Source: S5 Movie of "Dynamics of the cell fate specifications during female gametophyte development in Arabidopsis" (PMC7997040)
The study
The authors culture isolated Arabidopsis thaliana ovules in vitro and film the female gametophyte inside them by spinning disk confocal microscopy, following nuclei, membranes and cell-type markers. The mature gametophyte has an egg cell, a central cell, two synergid cells and three antipodal cells.

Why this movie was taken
It follows a marker chosen for synergid fate at stages FG4 (4-nucleate) to FG5 (8-nucleate/7-celled). One ovule carries MYB98pro::GFP–MYB98 (green), a fusion of a transcription factor needed for synergid function; the matching figure legend gives the background as the myb98 mutant. The caption also lists RPS5Apro::H2B–tdTomato (magenta, nuclei), but no magenta is evident in the first and last frames, so it is unsure whether that channel is shown. Single panel; images every 5 min; printed clock in h:min, from −06:20 to 22:50, with zero set by the authors. Scale bar 20 µm per the movie caption (the figure legend says 10 µm).

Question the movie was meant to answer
When and where in the female gametophyte is GFP–MYB98 signal seen, and does its distribution or brightness change over time?

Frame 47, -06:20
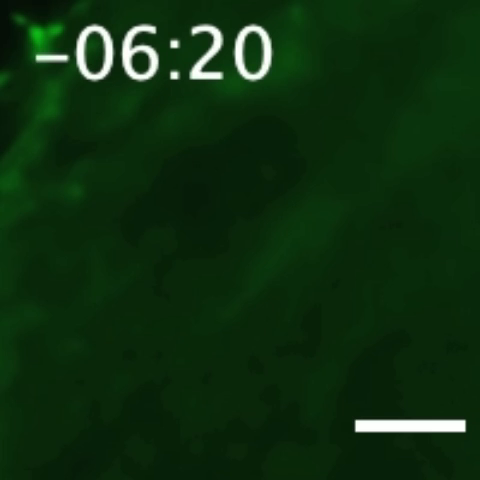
The female gametophyte is a coenocyte buried in the ovule's sporophytic tissue. At FG4 its four nuclei share one cytoplasm, two at the micropylar end and two at the chalazal end, usually separated by a large vacuole. One more round of mitosis gives eight nuclei, and walls then partition them into egg, central cell, two synergids and three antipodals. Known work places MYB98, an R2R3-MYB transcription factor, high in the synergid network: it is needed for the filiform apparatus and for the LURE peptides that attract pollen tubes. Here GFP–MYB98 under its own promoter reports when a nucleus's surroundings switch on that program, and, as a fusion, where the protein goes. The movie asks whether that happens before or after cellularization, and whether the signal starts out restricted to the synergids.

At −06:20 the synergid program is not detectably on: no nucleus in the ovule interior stands out with GFP. The dim elongated streak in the interior may mark the embryo sac or its border, but it lacks nuclear form. The brighter patches along the ovule's outer edge are probably autofluorescence from surface cells or debris rather than MYB98. With no histone signal evident, the nuclei cannot be counted, so the FG4 stage is inferred from the study's description.

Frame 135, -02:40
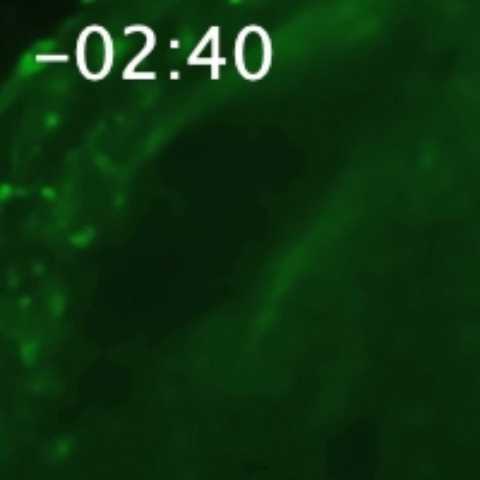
The synergid program still has not visibly switched on. In the nearly four hours to −02:40, no rounded, nucleus-like GFP–MYB98 signal appears in the ovule interior. Either the MYB98 promoter is silent or the fusion protein is too scarce to detect; without a nuclear marker, the frames cannot show whether the last mitosis has happened.

What becomes clearer is the embryo sac itself. It lies as a dark, elongated, vacuole-rich space between two long tissue boundaries. The inner boundary is a sharp curved line by about −04:40 and broadens again later, and the opposite one also sharpens. The same paired lines flank the sac in the study's lines that carry no GFP–MYB98, so they are probably autofluorescent cuticle or walls of the surrounding integument. Growth of the ovule through the focal plane probably contributes to their changing sharpness. Spots in the peripheral cells shift between time points and are probably autofluorescent plastids, since MYB98 is not expected there. The rounded end of the sac, near the lower ends of both lines and close to the spotted outer cells, is the micropylar end, where the synergids will form.

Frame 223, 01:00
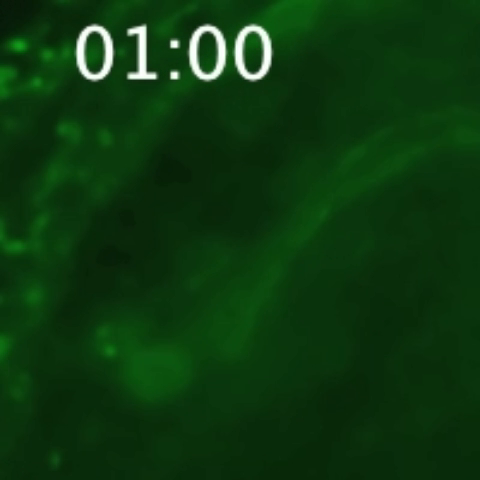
The synergid program is now coming on at the micropylar end of the embryo sac. Until clock zero that end holds no compact signal. At about 00:05–00:10 a faint patch the size of a nucleus appears there, by 00:20 there are two faint round patches, and at 00:45–00:50 two rounded spots of GFP–MYB98 stand out clearly. By 01:00 one is a broad, diffuse body and the other a fainter haze holding two sharp spots, which could be its edge or overlying autofluorescent plastids. The whole pocket brightens step by step over this hour while the surrounding tissue does not, which fits new synthesis better than a structure moving into focus.

The compact, nucleus-sized shapes suit a transcription factor imported into nuclei. The faint patches shift between time points before 00:45, so they need not all be synergid nuclei; weak early expression in a neighbouring egg or polar nucleus would look the same. In other work MYB98 expression starts during cellularization and is later restricted to the synergids (PMC10200956). In the study's membrane movie clock zero falls as walls enclose the cells. If zero means the same here, the onset follows walling by minutes to an hour, but no wall is visible in this ovule.

The long bands beside the sac were present before any patch, so they are probably not MYB98.

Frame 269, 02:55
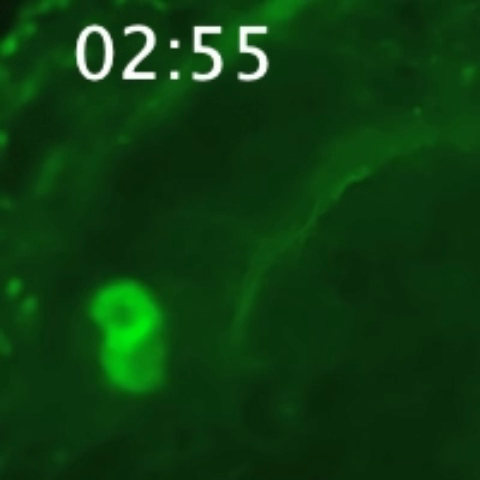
The synergid program is now clearly on: GFP–MYB98 persists in the same micropylar pocket and brightens strongly over these two hours, ruling out a structure that merely passed through focus. The signal is two adjoining lobes, plain at 01:20–01:25, as expected for a synergid pair. They overlap and change orientation, and the overlap is the brightest part at 02:50, so light from both adds up where one lies over the other. One lobe is often brighter. That could mean unequal MYB98 levels, but depth and overlap could also produce it.

By 02:55 one lobe is a ring around a dark centre, probably a nucleus with the fusion excluded from its nucleolus, as suits a transcription factor. The size agrees. The ovule's peripheral plastids match those in the study's other movies only if the scale bar is 10 µm, and each lobe is then about 6 µm wide, like the synergid nuclei in the study's histone movie and smaller than a whole synergid. No other part of the embryo sac rises comparably, so strong expression is local. Two nuclei in shared cytoplasm and two walled cells would look alike here.

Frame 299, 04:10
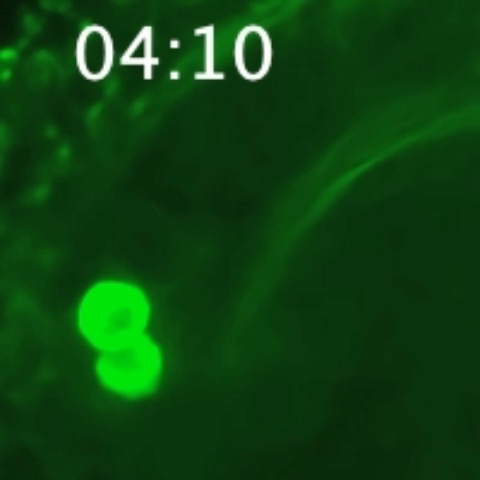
The two putative synergids keep building up GFP–MYB98, so the program is being reinforced rather than pulsing on briefly. The pair brightens until about 03:20, then much of it reaches display saturation by 03:30–03:35, hiding further rises and any difference between its brightest parts. Continued promoter activity with a stable fusion protein is the likely cause, though slow GFP maturation would delay the visible rise.

The lobes overlap almost completely at 03:55, yet two rounded bodies with a notch between them are distinct at 04:10. That supports two separate, turning units; the bright middle at 03:05 fits their overlap. Both are now strongly positive, making expression in only one synergid unlikely. No egg- or central-cell-like neighbour lights up, but no wall is resolved either.

The dim pocket inside each body, broad and off-centre at 03:05–03:20 and smaller at 04:10, probably marks the large nucleolus of a turning nucleus. The bodies stay close to nuclear size, about 6–7 µm if the bar is 10 µm, so vacuoles in a whole, much larger synergid are a poorer explanation.

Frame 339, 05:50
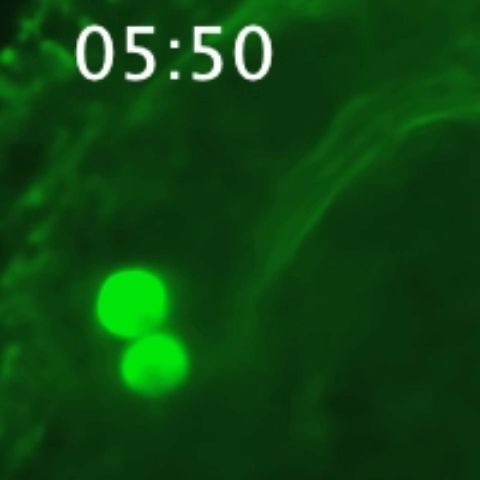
The two putative synergids hold their program at high output, with GFP–MYB98 filling both bodies at or near display saturation throughout, so the marker cannot show whether expression is still climbing. Expression also stays confined to this pair: no third body lights up nearby where an egg or central cell would be expected.

The pair overlaps into one outline around 04:45–05:00, then opens into two almost circular bodies that barely touch at 05:50. Because the overlap comes and goes, this is probably mostly reorientation, not a division or steady separation. Smooth, round outlines with a dark gap between them fit two nuclei better than two whole synergids, which are typically elongated and pressed together along a shared wall.

The dim pockets change position within about 15 minutes and look irregular in one body at 05:15. Turning nuclei with off-centre nucleoli could produce this, but small vacuoles in GFP-filled cytoplasm remain possible. Walls are still unresolved, so cellularization cannot be judged.

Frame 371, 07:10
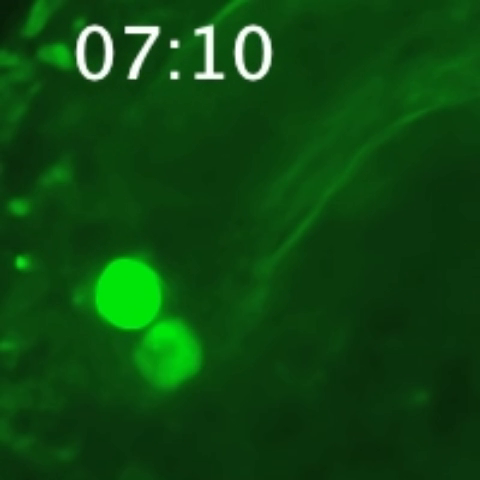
The synergid program stays on in both bodies, but they no longer look equal. One remains saturated throughout, while its partner, nearly as bright at 05:50, shows a dimmer region at 06:15–06:30 and is weaker from 06:45 to 07:10. Their outlines merge at 06:05 and 06:30 and separate again between, so reorientation continues. The dimmer body may simply lie deeper or be cut off-centre: in the study's histone movie, too, one synergid nucleus looks brighter than its sister. A real difference in GFP–MYB98 between sister synergids is possible, but saturation hides the brighter one's level, and the drop needs to persist to count.

The dimming exposes internal structure: a rim around a broad dim centre at 06:45–06:55, becoming patchy by 07:10. A nucleus whose large nucleolus excludes the fusion would give the rim, and uneven nucleoplasm or a tilted section could give the patches. Both bodies keep a nucleus-like size and roundness, so vacuolated cytoplasm is the weaker alternative. The brighter body's notch at 06:45 is gone at 06:55, consistent with turning. No third body switches on beside the pair.

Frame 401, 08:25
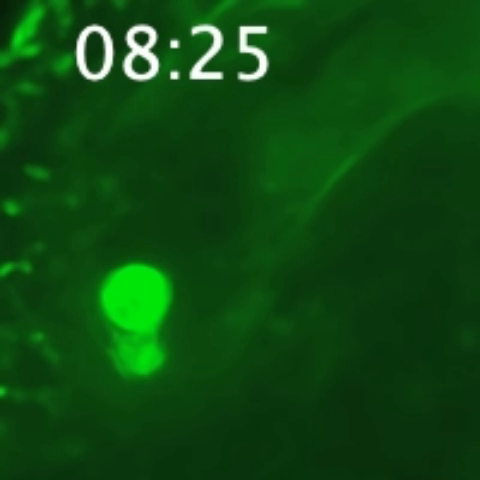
Both putative synergids keep the MYB98 program on, and the inequality seen at 07:10 largely persists, so it was more than a momentary flicker. The weaker body partly recovers by 07:45, when one side is nearly as bright as its partner, then looks dimmer again at 08:00–08:15. Changing depth or internal arrangement explains that better than rapid swings in GFP–MYB98 amount. The brighter body also drops below saturation in places, exposing dim pockets from 07:35 that shift between time points, including a broad round one at 08:15, as a nucleolus in a turning nucleus would.

The pair stands clearly apart from 07:25 to 07:50, with centres about 7–8 µm apart if the bar is 10 µm, then closes up and overlaps from 07:55, opening again briefly at 08:10. Such quick reversals are movement, probably of nuclei within the egg apparatus or of the ovule itself, rather than lasting separation. The weaker body loses its round outline meanwhile, becoming cup-shaped and, by 08:25, streaky and irregular. It was a smooth, nucleus-sized disc at 07:35, so a nucleus moving through or out of the focal plane is the likelier reading, though some fusion in cytoplasmic strands cannot be excluded. No third body switches on.

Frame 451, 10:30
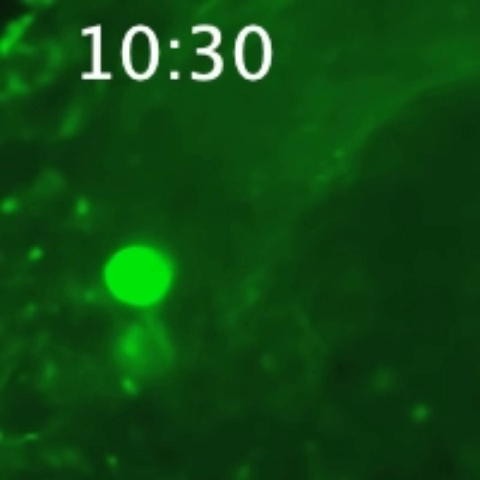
The MYB98 program now looks strongly unequal between the two bodies. One stays at or near saturation, while its partner fades unevenly: it is a well-defined, fairly bright body at 08:30, 09:05 and 09:35, blurs within minutes between and after these times, and is only a pale, streaked patch by 10:30. Sharpness and brightness fall together and partly return within five to ten minutes, which is too fast for protein turnover and resynthesis. Movement out of the focal plane therefore explains most of the fade, although a slower, real loss of GFP–MYB98 may lie beneath it.

The fading body shows a thin rim around a broad dim centre at 09:25, then a wider, uneven outline with small sharp spots, some perhaps overlying plastids. The bright body stays smooth and round, with one off-centre dim pocket from 09:05 to 10:10, so a nucleus with a nucleolus fits it well.

The fading body could in principle be an egg nucleus, since MYB98 expression is restricted to the synergids only later (PMC10200956), with weak expression in the egg or central cell also described (PMC3236301). Its position argues against this. It lies level with the bright body or nearer the micropyle, whereas the egg nucleus normally sits farther from the micropyle than the synergid nuclei. A second synergid is the better guess.

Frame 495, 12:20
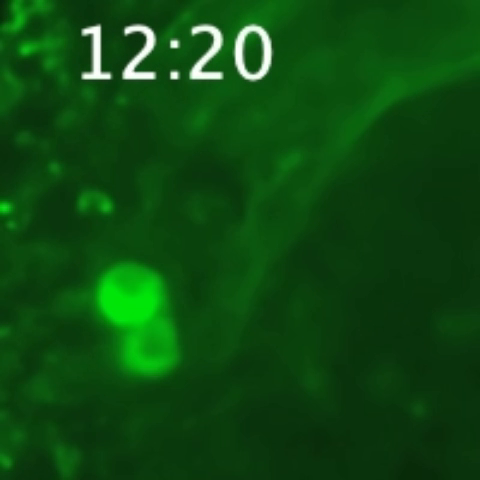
The MYB98 program is still on in both bodies, and the weaker one repeatedly returns. It is a soft patch at 10:45, then at 10:55 a sharply outlined body with a bright cap and a round dim pocket, then blurred again by 11:10. It is compact and brighter at 11:35, faint at 11:45, a sharp ring at 12:00, and at 12:20 a well-defined body touching its partner, with a bright rim around a dim centre. Edges and internal structure sharpen along with the brightness each time, and reversals take only five to ten minutes, so this body is moving in and out of the focal plane rather than losing and remaking GFP–MYB98. The protein was therefore still there during the faint spells. It remains dimmer than its partner even when sharp, so a modest true difference is possible.

The brighter body falls below saturation in part, exposing a broad dim region mostly on the side away from its partner. The rounded pocket at 12:20 suits a large nucleolus; the streaks at 11:05 and thin bright rim at 12:05 are less specific, and a vacuole pressing on the nucleus could contribute. No third body switches on.

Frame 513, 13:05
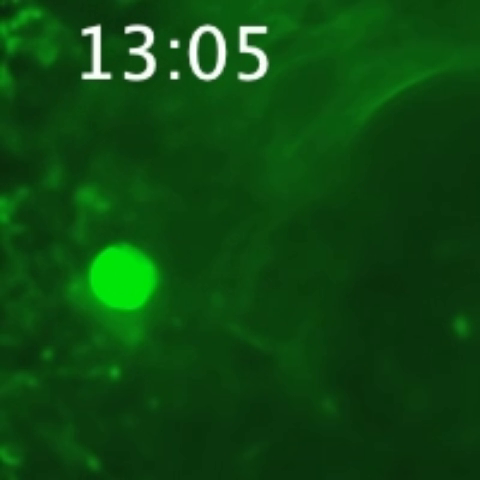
The MYB98 program stays strongly on in one body, while its partner drops from view again. The weaker body loses its rimmed outline by 12:25, then shrinks to a tapered tail against the bright body by 12:50. It is nearly hidden at 12:55 and only a faint haze by 13:05. Because it recovered after a similar fade, rotation behind its partner or out of the focal plane is more likely than loss of GFP–MYB98; the ovule's boundary bands also change shape and sharpness.

The bright body's dim pocket shifts to one side, then closes to a small notch at 12:55 and is gone by 13:05. A turning nucleus carrying its nucleolus out of the optical section could do this, as could a moving vacuole; saturation may also hide a weak pocket. The tail could instead be GFP-containing cytoplasm beside a bright nucleus, but the two equally bright bodies at 05:50 still favour separate units. No third body switches on.

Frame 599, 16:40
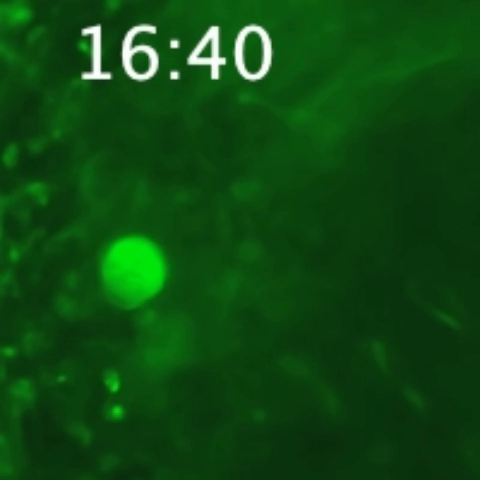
The MYB98 program stays strongly on in one putative synergid, while its partner is mostly out of view for more than three hours. The bright body keeps a nearly constant size and stays near saturation until about 16:00, dipping only slightly by 16:40, so this cell shows no sign of shutting the program down.

Almost nothing marks the partner at 13:40–14:30. A compact but dim patch appears at 15:00, and at 15:40 it is a disc with a fairly clear edge, narrower than the bright body and much dimmer. It blurs and returns as a small bright patch at 15:55, and by 16:40 it is a soft, rounded haze separated from the bright body by a gap. These brief returns show that the partner persists and still holds GFP–MYB98. Being dim even with a fairly clear edge hints at a real fall, but a section through only the cap of a nucleus would also be narrow and dim. Depth and level cannot be told apart here.

The bright body is mottled at 13:40, then shows a dim side at 14:15 and a streaked, dimmer lower part at 16:40. The smooth, round outline still suits a nucleus, though the streaks fit a simple nucleolus poorly and may reflect uneven focus or motion. No third body switches on.

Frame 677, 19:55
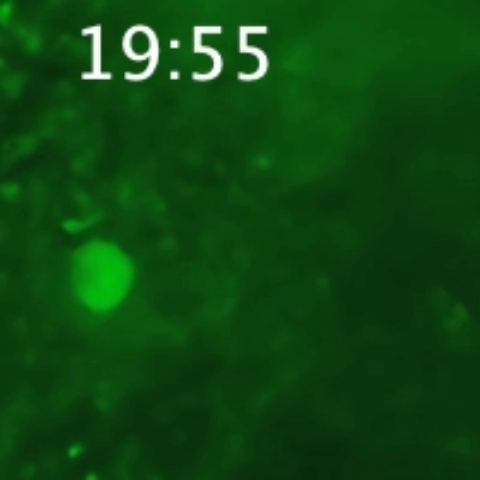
The MYB98 program remains on in one putative synergid, while its partner is seldom in view and dim when it is. At 17:15 the partner is a rounded disc with a fairly clear edge, about three quarters as wide as the bright body and far dimmer. A narrower disc suggests a section nearer the edge of a nucleus, so depth may account for part of the difference; a fall in GFP–MYB98 since 05:50, through reduced synthesis or turnover, is a plausible further cause. It vanishes by 17:45, returns as a faint patch at 18:50–19:25, and is haze again by 19:55, so movement in depth clearly contributes.

The bright body saturates at 17:45, then drops from about 18:00 to its lowest level near 18:30. It partly rebounds by about 19:10 before dimming again and looking flattened on one side at 19:55. The rebound argues for changing depth over steady shutdown, although it does not regain full saturation, so bleaching or a slow decline may add to it. At 18:50 it is almost evenly filled, which suits a nucleus sectioned away from its nucleolus. No third body switches on.

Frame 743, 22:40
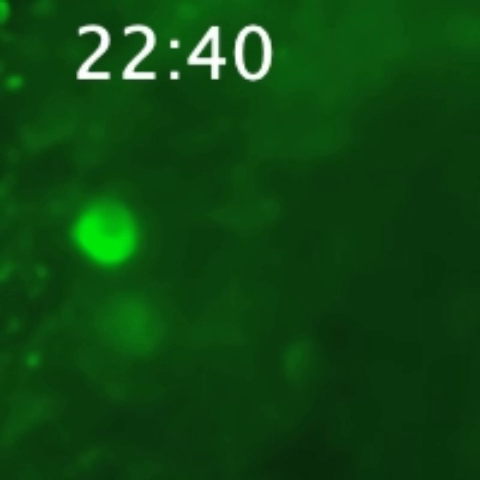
The partner comes back into view, showing that both bodies still hold GFP–MYB98 nearly a day after onset. Until 21:45 it is little more than haze. At 21:55 it is a compact, rounded body not far below the bright one in strength, and it stays visible with changing sharpness to 22:40. At 22:35 it is crisply outlined, with a rim and a small dark centre, as expected for a nucleus excluding the fusion from its nucleolus. It is only about half as bright as its neighbour then, although its own edge is in focus. Brightness that changes this much within minutes is mostly depth, but the crisp yet dim outline at 22:35 keeps a moderate true deficit likely.

The bright body recovers from its 19:55 low by 20:30 and saturates in part at 21:15, 22:25 and 22:40, so steady shutdown does not explain that low. It stays somewhat below its earlier, fully saturated level, so a slow decline or bleaching is possible. By 22:40 GFP–MYB98 forms a crescent around a rounded, off-centre dim pocket, again suiting a nucleus with a nucleolus.

The partner remains level with its neighbour or nearer the micropyle, which fits a second synergid better than an egg cell losing MYB98. The small, faint oval at 22:40 lies outside the embryo sac boundary and resembles earlier background spots, so it is not evidence of a third MYB98-positive cell.

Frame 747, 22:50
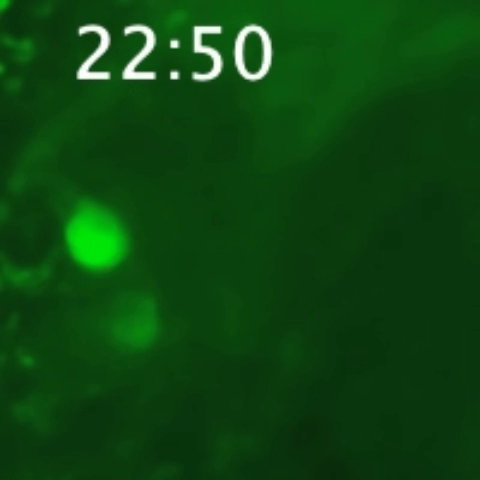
The two bodies end the movie much as they were at 22:40: one strongly MYB98-positive, the other clearly positive but weaker. The partner shows a sharp, nearly straight edge at 22:50 yet stays far dimmer, which again allows a truly lower GFP–MYB98 level, although its brightness has varied with depth throughout the past hour. That edge may be where its nucleus meets a wall or vacuole.

The bright body's rounded pocket gives way to a dim, tapered shoulder within ten minutes, as a nucleolus turning out of the section would. Small projections at 22:45 are gone by 22:50 and may be overlying autofluorescent bodies. The faint oval outside the sac is barely traceable, so it remains poor evidence of a third positive cell.

Overall, GFP–MYB98 appears at the micropylar end within the first hour after clock zero, rises in two nucleus-sized bodies to near saturation by about 03:35, and then looks unequal, largely as one of them moves in depth. Their size, shape and place best fit the two synergid nuclei. When walls formed remains unresolved here.

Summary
The Arabidopsis female gametophyte passes from a shared cytoplasm to walled cells with different fates, and MYB98 drives the synergid program needed for the filiform apparatus and for pollen tube attraction. From −06:20 to clock zero no nucleus-like GFP–MYB98 signal stood out in the embryo sac. Faint, nucleus-sized patches appeared at its micropylar end from about 00:05, and two were clear by 00:45–00:50. Both bodies brightened to near display saturation by about 03:35–04:10, probably through continued synthesis of a stable fusion protein.

They stayed comparably bright until about 05:50. One body then remained strong to 22:50, though below full saturation after about 18:00. Its partner looked dimmer from 06:45 and came and went: sharp at 10:55, 12:20, 21:55 and 22:35, faint or absent between. Its edges sharpened and blurred with its brightness within minutes, so movement in depth explains most of the change. It was still dimmer when sharp, so a moderate true difference is likely. If the bar is 10 µm, as the size of the ovule's plastids suggests, the bodies are about 6–7 µm wide. Their size, round outline and dim pocket fit nuclei with nucleoli. Walls were not visible.

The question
The movie answers this largely. GFP–MYB98 becomes detectable between about 00:05 and 00:50 and is confirmed by its persistence and brightening to 02:55. Signal is seen in two neighbouring bodies at the micropylar end, clearest at 04:10, 05:50 and 07:35, and no convincing third body persists. Brightness rises until saturation hides it, then becomes unequal (08:25, 16:40, 22:50), with brief recoveries of the weaker body (12:20, 21:55).

The two bodies are most simply the two synergid nuclei. The weaker lies level with the stronger or nearer the micropyle, whereas an egg nucleus normally lies farther from it, so an egg cell losing MYB98 is less likely but not excluded. The movie does not itself show whether expression begins before or after cellularization. In the study's membrane movie zero falls as walls enclose the cells; if zero means the same here, expression starts as or just after walls form. That fits other reports that MYB98 starts during cellularization and is later restricted to synergids (PMC10200956).

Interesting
1. The two bodies start nearly equal and look unequal after about 05:50. Depth can do this alone, since sister synergid nuclei also look unequal in the study's histone movie. Yet the partner is only about half as bright at 22:35 when crisply outlined. I am moderately sure a true difference exists. Unsaturated z-stacks with egg and synergid markers would tell.

2. The dim pocket moves or disappears within minutes in both bodies (04:10, 09:05–10:10, 22:35–22:50). This suits turning nuclei whose nucleoli exclude the fusion. My confidence is moderate; irregular, streaked shapes at 08:25 are not explained by a nucleolus alone. A nucleolar and a nuclear envelope marker would decide.

3. The first faint patches at 00:05–00:35 shift position before the pair settles, so egg or polar nuclei may briefly carry a little MYB98, as weak egg or central cell expression is described (PMC3236301). Confidence is low, because the signal is barely above background. Brighter, three-dimensional imaging of the first hour with a histone marker would test this.

